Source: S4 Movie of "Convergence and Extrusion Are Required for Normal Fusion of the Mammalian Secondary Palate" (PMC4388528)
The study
The authors dissect recently adhered secondary palatal shelves from E14.5 mouse embryos, culture them oral surface down in soft agarose at 37°C, and film them by confocal microscopy to see what the cells do while the two shelves join. They also test the role of actomyosin contractility with drugs and mouse mutants.

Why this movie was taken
It is part of the basic description of cell behaviour, here in the middle palate, with no drug treatment described. The explant is K14-Cre; ROSA26 mTmG/+: epithelial cells that have undergone Cre recombination carry membrane GFP (green), and non-recombined cells carry membrane tdTomato (red). Single panel, one optical plane (Z2, 5 µm depth). Five midline cells were tracked in ImageJ, each in its own colour: circles mark cell centres, lines their paths. The last frame shows only the track lines on black. Images every 15 min for 13 h; no clock is printed. Scale bar 20 µm. The caption does not say which side of the frame is anterior.

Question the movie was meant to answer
Do cells at the midline of the middle palate change position during culture, and if so, how?

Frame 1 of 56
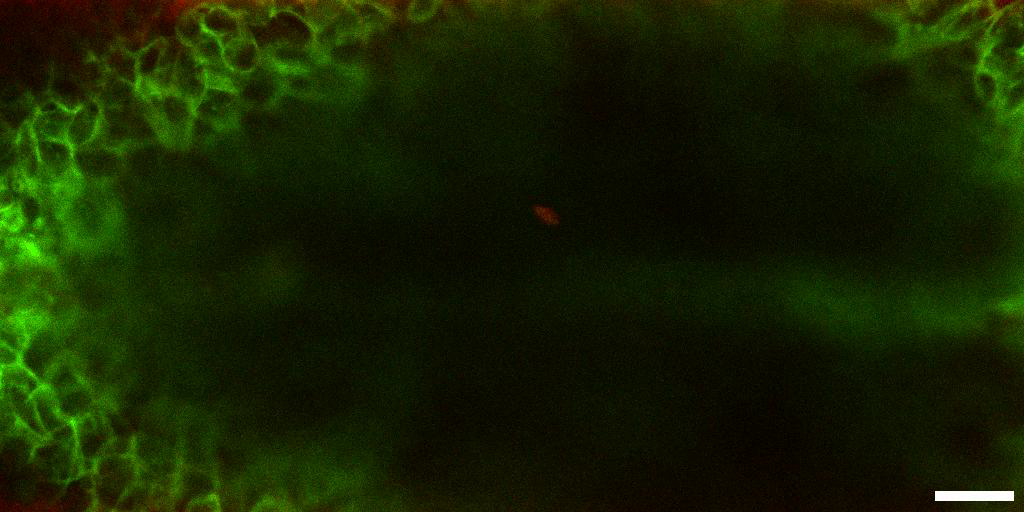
The secondary palate forms when two shelves, each a mesenchymal core covered by epithelium, meet at the midline. Their epithelia adhere into a shared seam, which must then be removed so that the mesenchyme becomes continuous. Other work has proposed cell death, migration toward the oral or nasal surface, and conversion to mesenchyme as ways of clearing it. Migration and cell rearrangement would need junctions to be remodelled, probably by actomyosin pulling on cadherin-linked membranes. Here K14-Cre marks epithelial descent: recombined cells carry membrane GFP, while unrecombined cells, mostly mesenchyme, keep tdTomato. Tracking will test whether midline cells hold their places or travel, and in which direction.

At the start, packed epithelial cells roughly 10 µm across, outlined by membrane GFP, are sharp only at one end of the field and in the corners. They border a large, nearly signal-free centre. With only faint tdTomato, and that mainly outside this rim, the centre is probably not exposed mesenchyme; more likely the oral surface curves away from this plane, leaving a groove. A blurred GFP band running lengthwise from the opposite end is probably midline epithelium out of focus. A single frame cannot show movement, and no tracks are drawn yet.

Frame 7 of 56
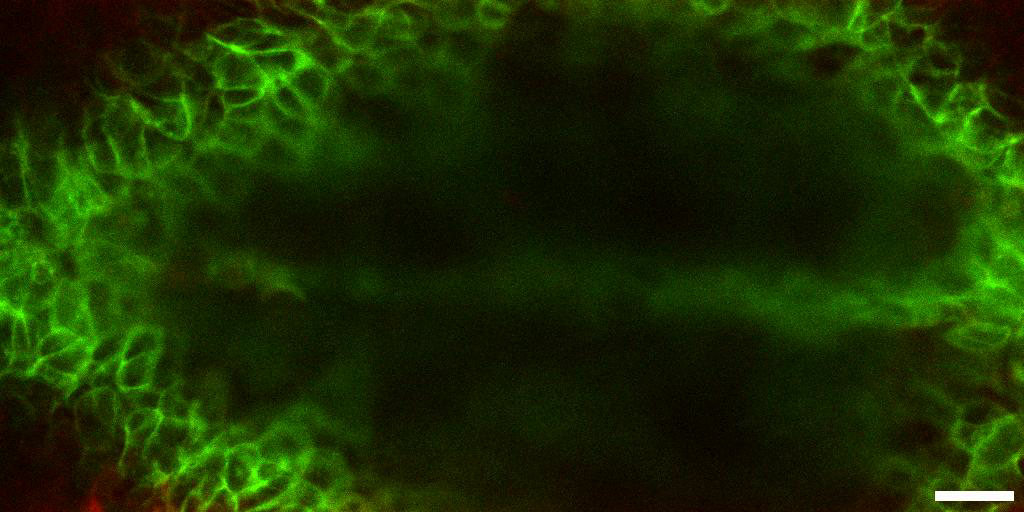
Over these 1.5 hours the explant is still settling: rim and blurred midline tissue slide together, about 12 µm lengthwise toward the end where the rim was first sharp and about 6 µm sideways. Because both ends move alike, this is drift of the whole piece, not cell migration.

More of the oral epithelium also comes into this plane, as expected if the tissue rises or flattens relative to the focus. The GFP-outlined rim gains cells at both ends, partly because drift brings new cells into view at one of them, and narrows the nearly signal-free centre. The midline GFP band dims slightly at first, then from about frame 5 strengthens and can be followed along nearly the whole groove, with its sharpest part joining the rim at the end where it was first seen. This supports the groove reading, with the midline epithelium lying on its floor.

Within the rim, some cells look stretched and their outlines change between frames, so neighbours may be rearranging, though a shifting plane would also replace one set of outlines with another. A cluster of bright GFP bodies at one end could be a fragmenting, dying cell, but this is a guess. Midline cells are still unresolved and no tracks are drawn, so their movement remains untested.

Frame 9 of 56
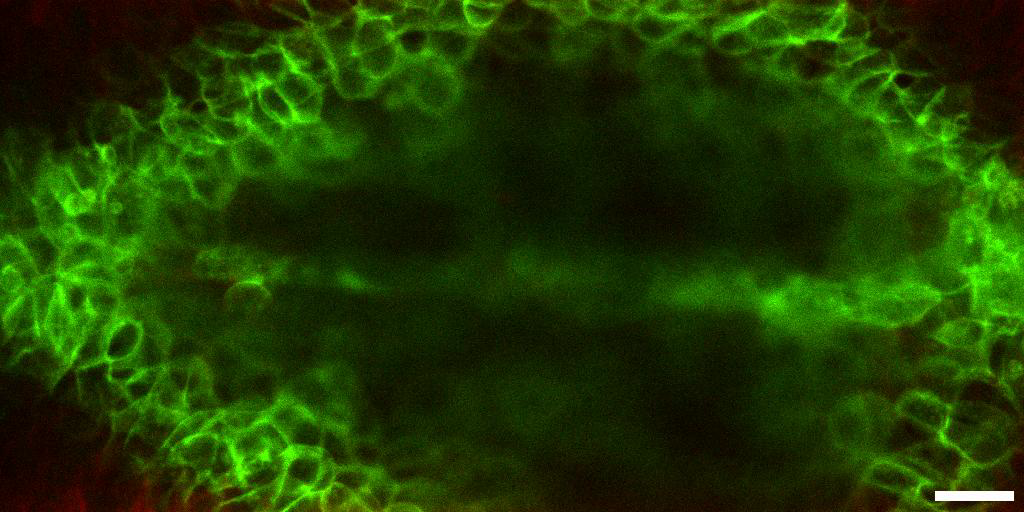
The midline epithelium is becoming resolvable as tissue, most clearly at the end where its band meets the rim. Within 30 minutes the blurred GFP there sharpens into a membrane-bordered, tapering strip joined to the rim by a thin strand. The whole explant slides another 4 µm or so in the same direction as before, and one flank also shifts about 2 µm toward the midline in places, while rounded outlines appear along the rim's inner side. That fits a drifting, curved epithelial sheet rising through a fixed optical plane, so the sharpening is not yet evidence that midline cells are migrating.

The midline comes into view before the darker tissue on either side, so I would refine the earlier picture: the epithelium probably forms a raised ridge within the groove rather than lying flat on its floor.

Near the other end, a thin-walled round body roughly 10 µm across is complete in frame 8 and only partly outlined in frame 9, beside a grainy patch that appears to carry both signals. It may be a rounded cell or a bleb from a dying or extruding one, but its origin is not seen.

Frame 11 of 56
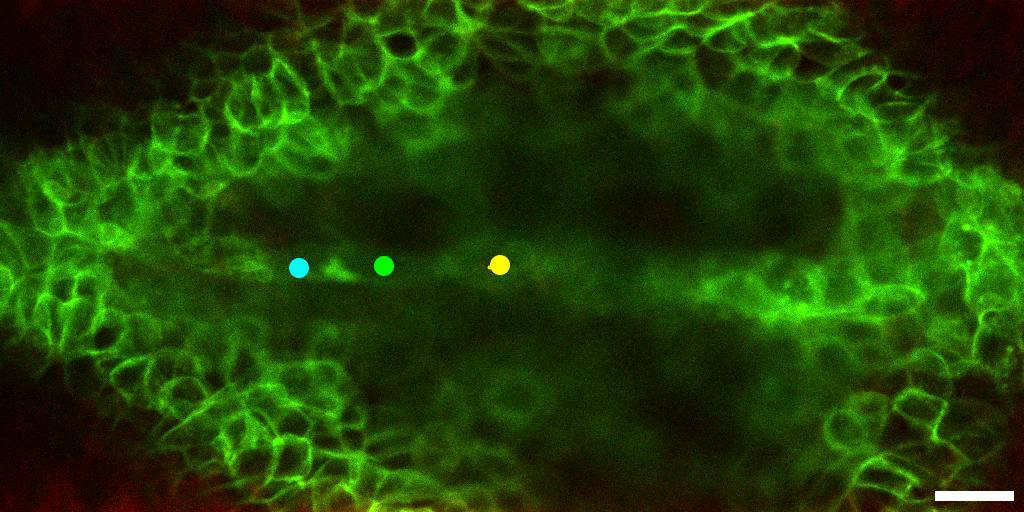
Three midline cells become trackable from frame 10, giving the first measurement of position. Over one 15-minute step all three centres shift about 2-3 µm along the midline, the same way, toward the end where the midline epithelium was first resolved. The flanking epithelium, still drifting slowly, moves the opposite way, so drift of the whole explant cannot produce this step and if anything hides part of it. Directed movement is possible, but one step is close to placement error for such blurred cells, and a bright patch beside the markers does not clearly follow them.

One flank behind the tracked cells also shifts about 3 µm toward the midline over these 30 minutes, while the other hardly moves sideways. The two shelves' oral epithelia may be starting to draw together there, although a sloping sheet rising through the plane could look alike.

The midline strip now resolves into membrane-bounded cells, including an oval one near its tip, and more rim cells appear on the inner side, as expected if the epithelium keeps rising into this plane.

The thin-walled body is gone by frame 10. It was probably a loose cell or bleb that left the plane or broke up, rather than an integrated epithelial cell.

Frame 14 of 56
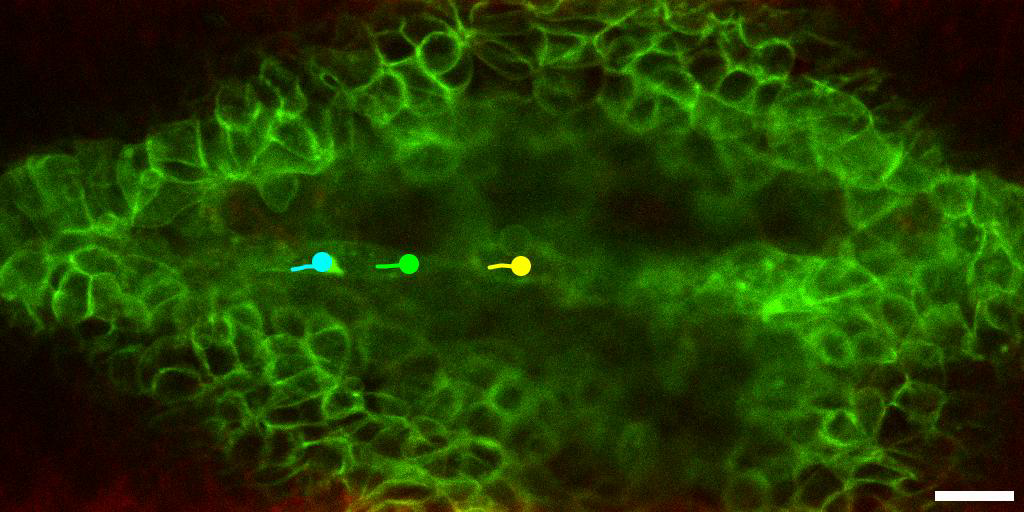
The tracked midline epithelial cells are now moving persistently along the seam. All three advance at every step toward the end where the midline strip was first resolved, adding about 5-6 µm in 45 minutes and reaching roughly 8 µm over the first hour of tracking. This exceeds the single-step placement doubt I raised earlier.

Their spacing hardly changes, so they behave like a coupled file, perhaps carried or pulled through their junctions; there is no sign yet of cells inserting between them. The flanking epithelium still drifts about 0-2 µm the other way along the seam, which argues against whole-explant drift as the cause. The flanks are not still sideways: behind the tracked cells one moves about 4 µm toward the midline while the other stays put, so the epithelia of the two shelves are closing on the seam. That could squeeze midline cells forward, but this is a guess, and tissue rising or tilting through the plane may add to it.

The bright patch stays almost in place while the rearmost tracked cell catches up with it, so it is probably a separate body, perhaps debris or a cell fragment. More rim cells gain sharp outlines, and the strip broadens to meet the rim ahead, so tissue is still entering focus. Actomyosin's role is untested here.

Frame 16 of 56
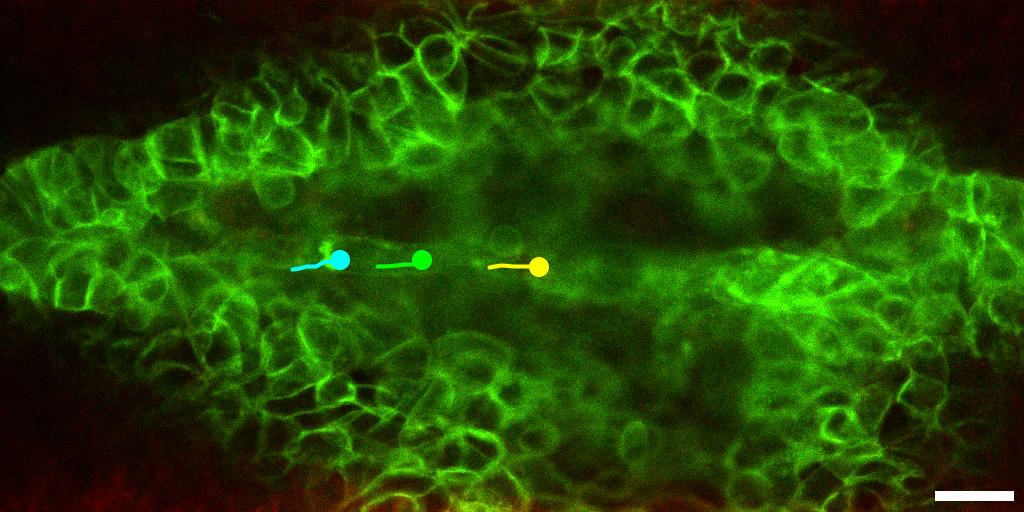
The midline epithelial cells keep travelling along the seam as a group. In these 30 minutes the two outer tracked cells advance about 4-5 µm and the middle one about 3-4 µm, bringing each to roughly 12 µm in 1.5 hours. The pace, near 8 µm per hour, is steady. Spacing changes by only about 1-1.5 µm, close to placement error, so the cells still look mechanically coupled, with no sign of neighbour exchange.

The flanking cells shift little along the seam, but one flank moves another 2-2.5 µm toward the midline while the other stays put. Where the flanks meet behind the tracked cells they now form a narrower strip with cells of both sides facing each other, so oral epithelium is converging as the midline cells move away from that end.

The rearmost cell now passes the bright GFP patch, which supports calling that patch separate debris or a fragment.

Ahead, the midline strip resolves into a wedge of cells, several stretched along the seam. Its near edge appears closer to the advancing cells, so seam tissue may be converging or compacting lengthwise. However, more rim cells also sharpen, including beside the rear of the seam, so some of this is probably tissue rising into the plane. Nothing here separates active crawling from being pulled or pushed by neighbours.

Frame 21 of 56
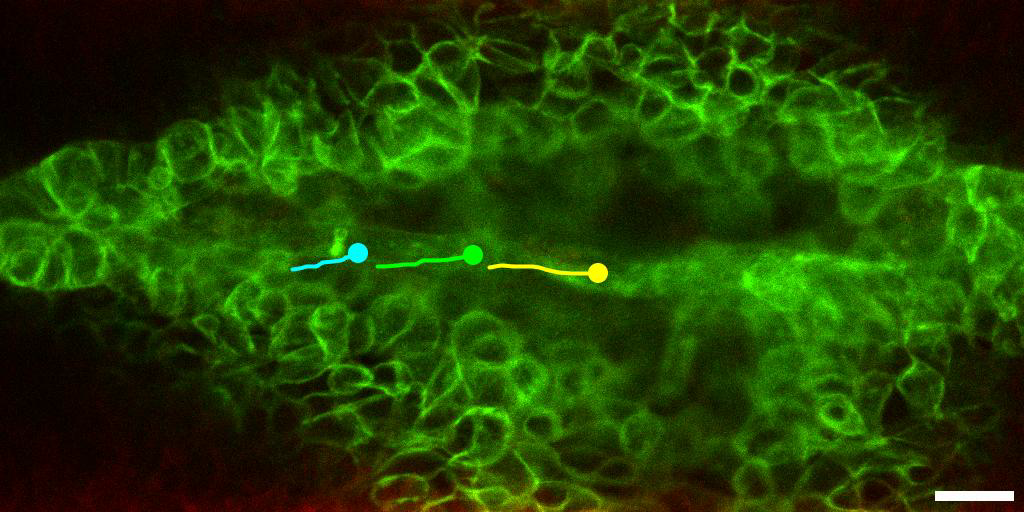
The midline epithelial cells are still travelling along the seam, but no longer at one pace. Over these 75 minutes the leading tracked cell advances about 15 µm and the middle one about 13 µm, both speeding up to roughly 3 µm per frame. The rear cell moves only 4-5 µm, slowing at first and picking up in the last two steps. The gap between rear and middle cells widens by about 8 µm, so a file with nearly fixed spacing no longer fits.

The flanks beside the tracked cells now shift about 3 µm the same way. That drift is far too small to explain the lead cells, but it leaves the rear cell hardly outpacing its neighbours. The seam is therefore probably elongating between rear and middle cells, either by stretching of the intervening cells or by neighbours inserting between them, as in intercalation; membranes are too blurred to tell.

At the same time the flanks close on each other by about 4-7 µm, so the epithelium narrows across the midline as this stretch of seam lengthens. That pattern would suit convergent extension, though cause and effect are not shown.

Ahead, the wedge loses its sharp outlines and moves little, so the lead cell closes on it and seam tissue between them must compact, turn over or leave the plane. Rim cells beside the rear end also fade, so local tilting or depth change continues.

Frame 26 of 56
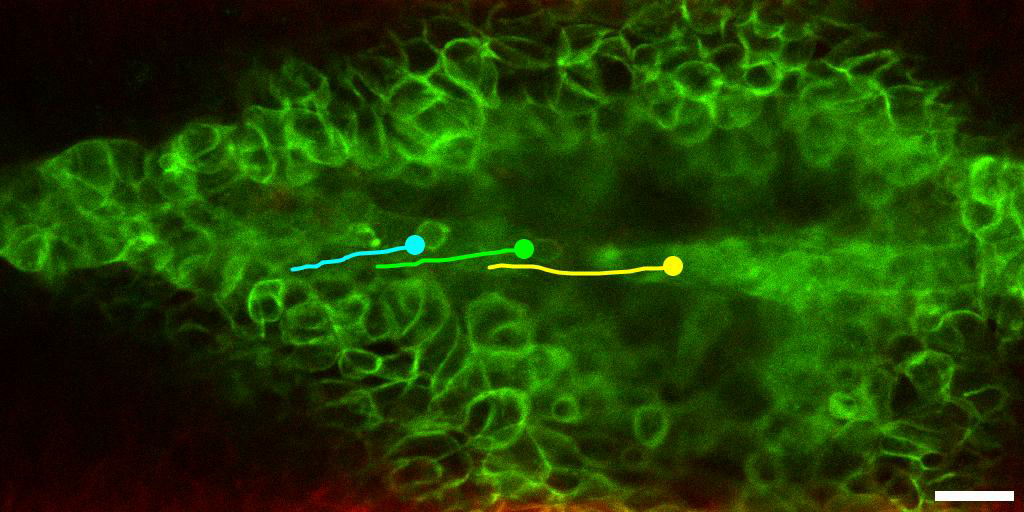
The midline epithelial cells keep travelling along the seam, and the rear cell has caught up in pace. Over these 75 minutes the lead cell advances about 19 µm, the rear about 14-15 µm and the middle about 13 µm. The rear–middle gap stops widening and shrinks slightly, while the gap ahead grows by about 6 µm. Stretching is therefore not confined to one weak spot; it has shifted forward, as if faster tissue ahead were pulling on cells behind. Intercalation between them remains possible but unresolved.

The flanking epithelium all round also shifts about 2.5-4 µm the same way, so the explant contributes some drift, but far too little to explain the tracks. The two flanks close on each other by another 1-4 µm, and behind the tracked cells they now meet in a narrow double row across the midline.

The bright GFP patch breaks into smaller dots and moves about 8 µm in the same direction, so it is probably fragmenting debris now partly carried by the seam. From frame 23 a thin-walled, round profile is clear just ahead of the rear cell and persists; it may be a bulging or extruding cell, or a bleb, but no expulsion is seen.

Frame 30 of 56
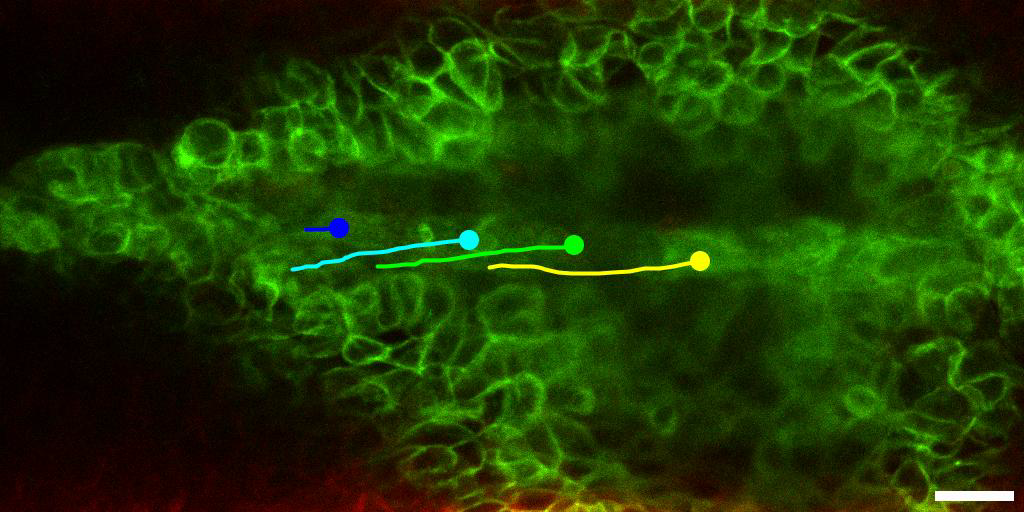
The midline epithelium keeps streaming along the seam, but the fast zone has moved rearward. In this hour the rear cell advances about 14 µm and the middle one about 12 µm, while the lead cell slows to about 7 µm. The gap between middle and lead, which had been widening, shrinks by about 6 µm. That weakens my idea of faster tissue ahead pulling on cells behind; the lead cell may be meeting resistance, while cells behind crawl or are pushed.

A fourth cell, tracked from frame 27 nearer the rear rim, covers about 8 µm in 45 minutes, so seam cells further back are moving too. Curved membranes beside it in frames 27-29 run from the rim into the seam, perhaps rim cells being drawn in.

The debris keeps pace with the rear cell, so it is now fully carried. Some flanking rim cells shift 2-4 µm the same way, so drift could be a sizeable part of the lead cell's smaller advance, but not of the others'.

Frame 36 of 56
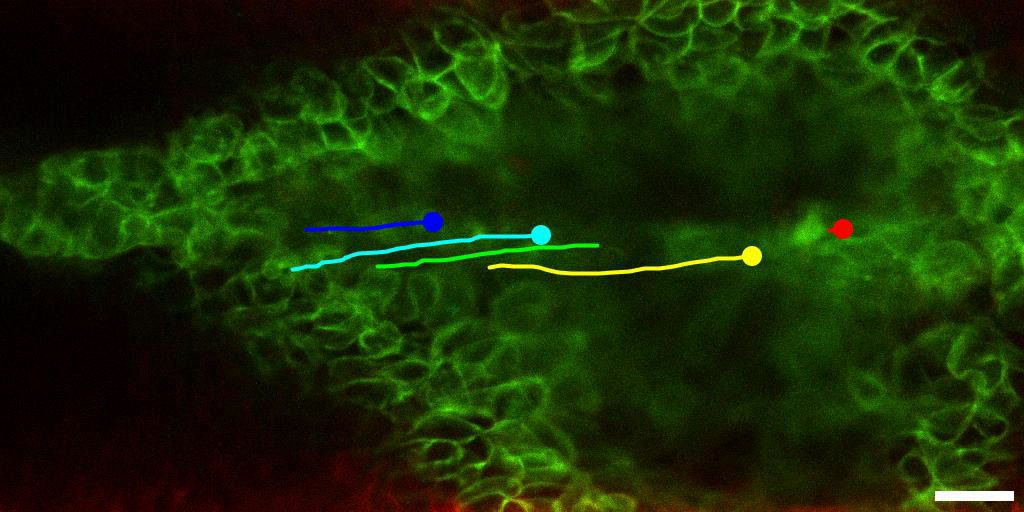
The midline epithelium is now compressing along its length while it streams. Over these 90 minutes the fourth, rearmost tracked cell advances about 24 µm, the rear cell about 18 µm and the lead cell about 13 µm, so cells behind are closing on those ahead. This strengthens the idea that cells ahead meet resistance while cells behind crawl or are pushed, although the fourth and rear cells also slow toward the end. Flanking rim cells shift at most about 3 µm the same way, too little to explain the flow. Behind the stream the two flanks are still drawing together, leaving a strip roughly half as wide as when tracking began.

The middle cell advances about 6 µm until frame 33, then its tracking ends. It may have left the plane, been extruded or died, but its fate is not visible. The carried debris falls slightly behind the rear cell and fades.

A bright GFP body flares abruptly ahead of the lead cell in frames 31-32, then spreads with a ragged outline and is still visible at frame 36. It shifts about 5 µm against the stream rather than with it; it may be a dying or extruding cell. A fifth cell beside it, tracked from frame 35, takes one step of 3-4 µm with the stream, too little to establish a trend.

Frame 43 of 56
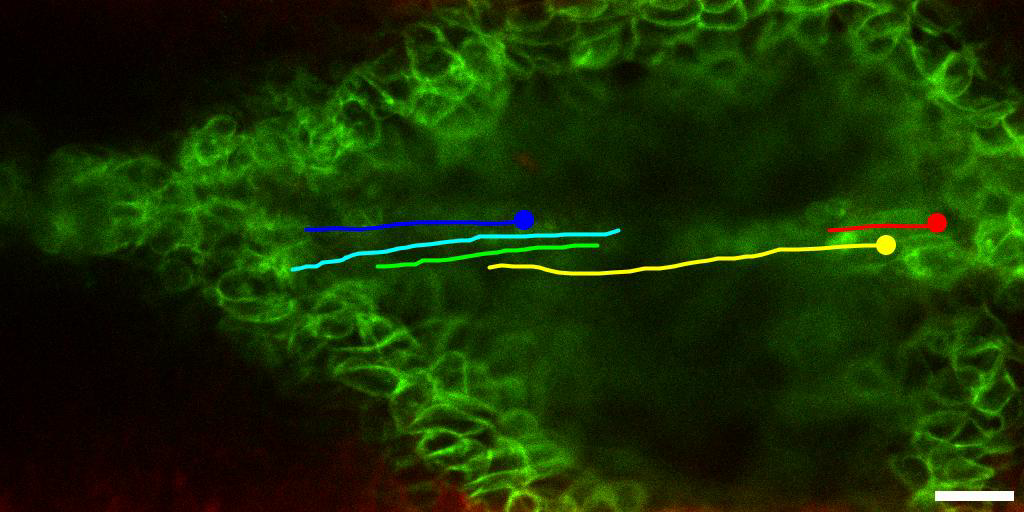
The midline epithelium now streams faster at its front, and crowding has moved toward the far rim. Over 105 minutes the lead cell advances about 34 µm, accelerating from about 2-3 to 5-6 µm per frame. The fourth and fifth cells each gain about 23-24 µm, but the fifth slows at the end, so the lead closes on it by about 10 µm. Meanwhile the lead pulls about 8 µm further ahead of the rear cell, so the compression behind the lead was temporary. Stretching and crowding probably travel along a coupled tissue, though crawling and pulling remain indistinguishable. Flanking rim cells near the front barely move along the seam, so drift cannot explain this.

The bright GFP body brightens again, breaks up from about frame 39 and is now carried forward in pieces, leaving small rounded profiles behind. It could be a fragmenting or extruding cell. The rear cell's tracking ends after frame 42; its fate is not visible.

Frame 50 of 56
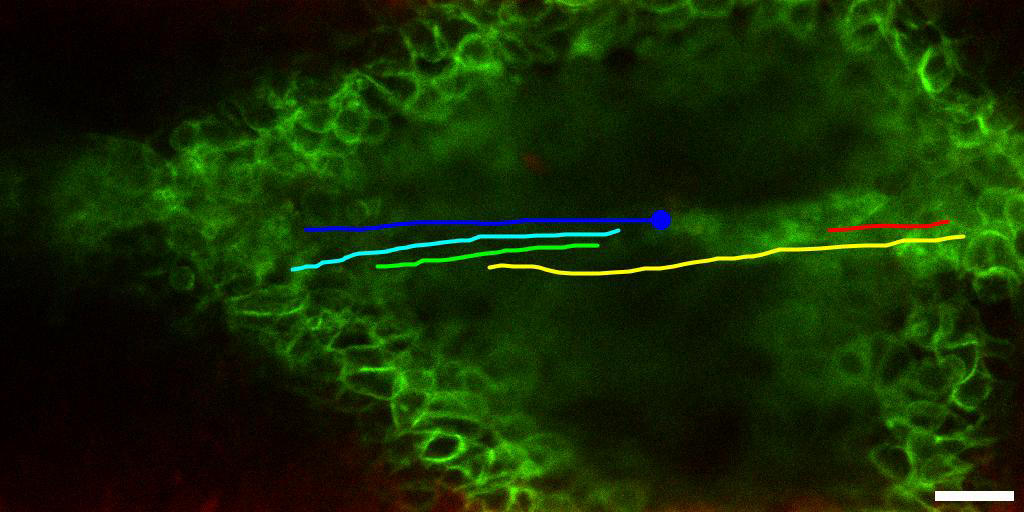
The midline epithelium is still streaming, and its leading cells have now travelled almost to the far rim. The lead cell advances about 19 µm in 75 minutes, slowing from 4-5 to about 3 µm per step, before its track ends after frame 48. The fourth cell covers about the same distance behind it, so this long stretch of seam neither lengthens nor shortens overall. The fifth cell's track ends after one more step, at frame 44.

Both front tracks stop where crowded GFP-bearing tissue widens against rounded rim cells. Arriving cells probably pile up, merge with the rim or leave the plane; extrusion and death are possible, but no fate is visible. Flanking cells at the far rim shift about 5 µm the opposite way, arguing further against drift and perhaps showing the rim drawn inward.

The fourth cell then speeds up, with an apparent 10 µm jump in the last step. With its outline unresolved, this could be a placement error rather than real acceleration.

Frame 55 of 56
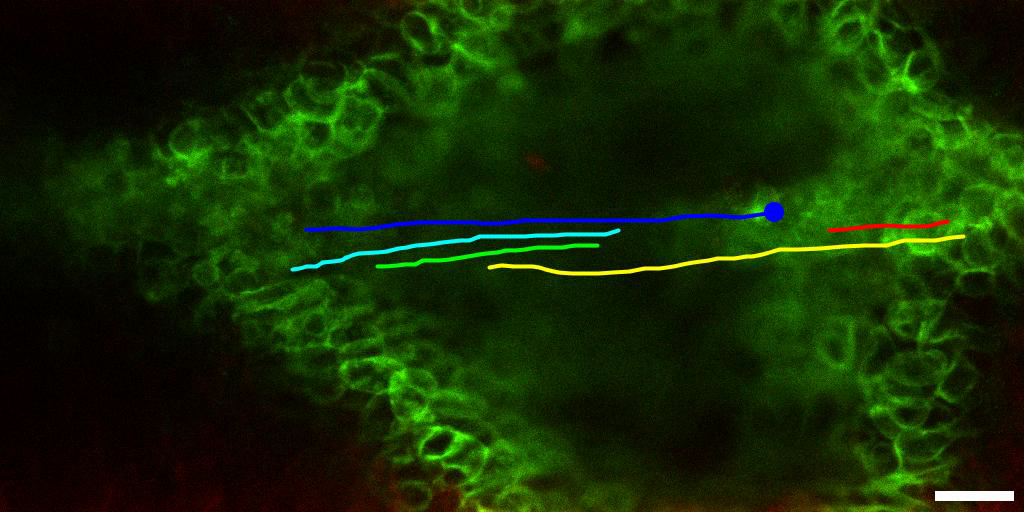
The midline epithelium is now draining toward the far rim, and its rear end follows. The fourth cell, the only one still tracked, advances about 29 µm in 75 minutes, at 5-8 µm per step before slowing to 3-4 µm as it reaches the crowded tissue. That sustained speed makes real acceleration likely, though the earlier 10 µm jump may still include placement error. In seven hours this cell has covered nearly 120 µm.

The bright GFP band ahead shortens from behind and broadens from about 25 to nearly 40 µm as it joins the rim, where rounded membranes sharpen. Cells are probably accumulating there, although tissue rising into focus would look similar. Behind, the seam shows only diffuse GFP: the epithelium may have moved out or left this plane, so clearance is not proven.

The far rim as a whole, on both flanks and across the end, moves about 4-5 µm against the stream while the near rim stays mostly in place, again arguing against drift. The oral epithelium there is approaching the arriving midline cells. Actomyosin contraction could be pulling both tissues together, but force is not measured here.

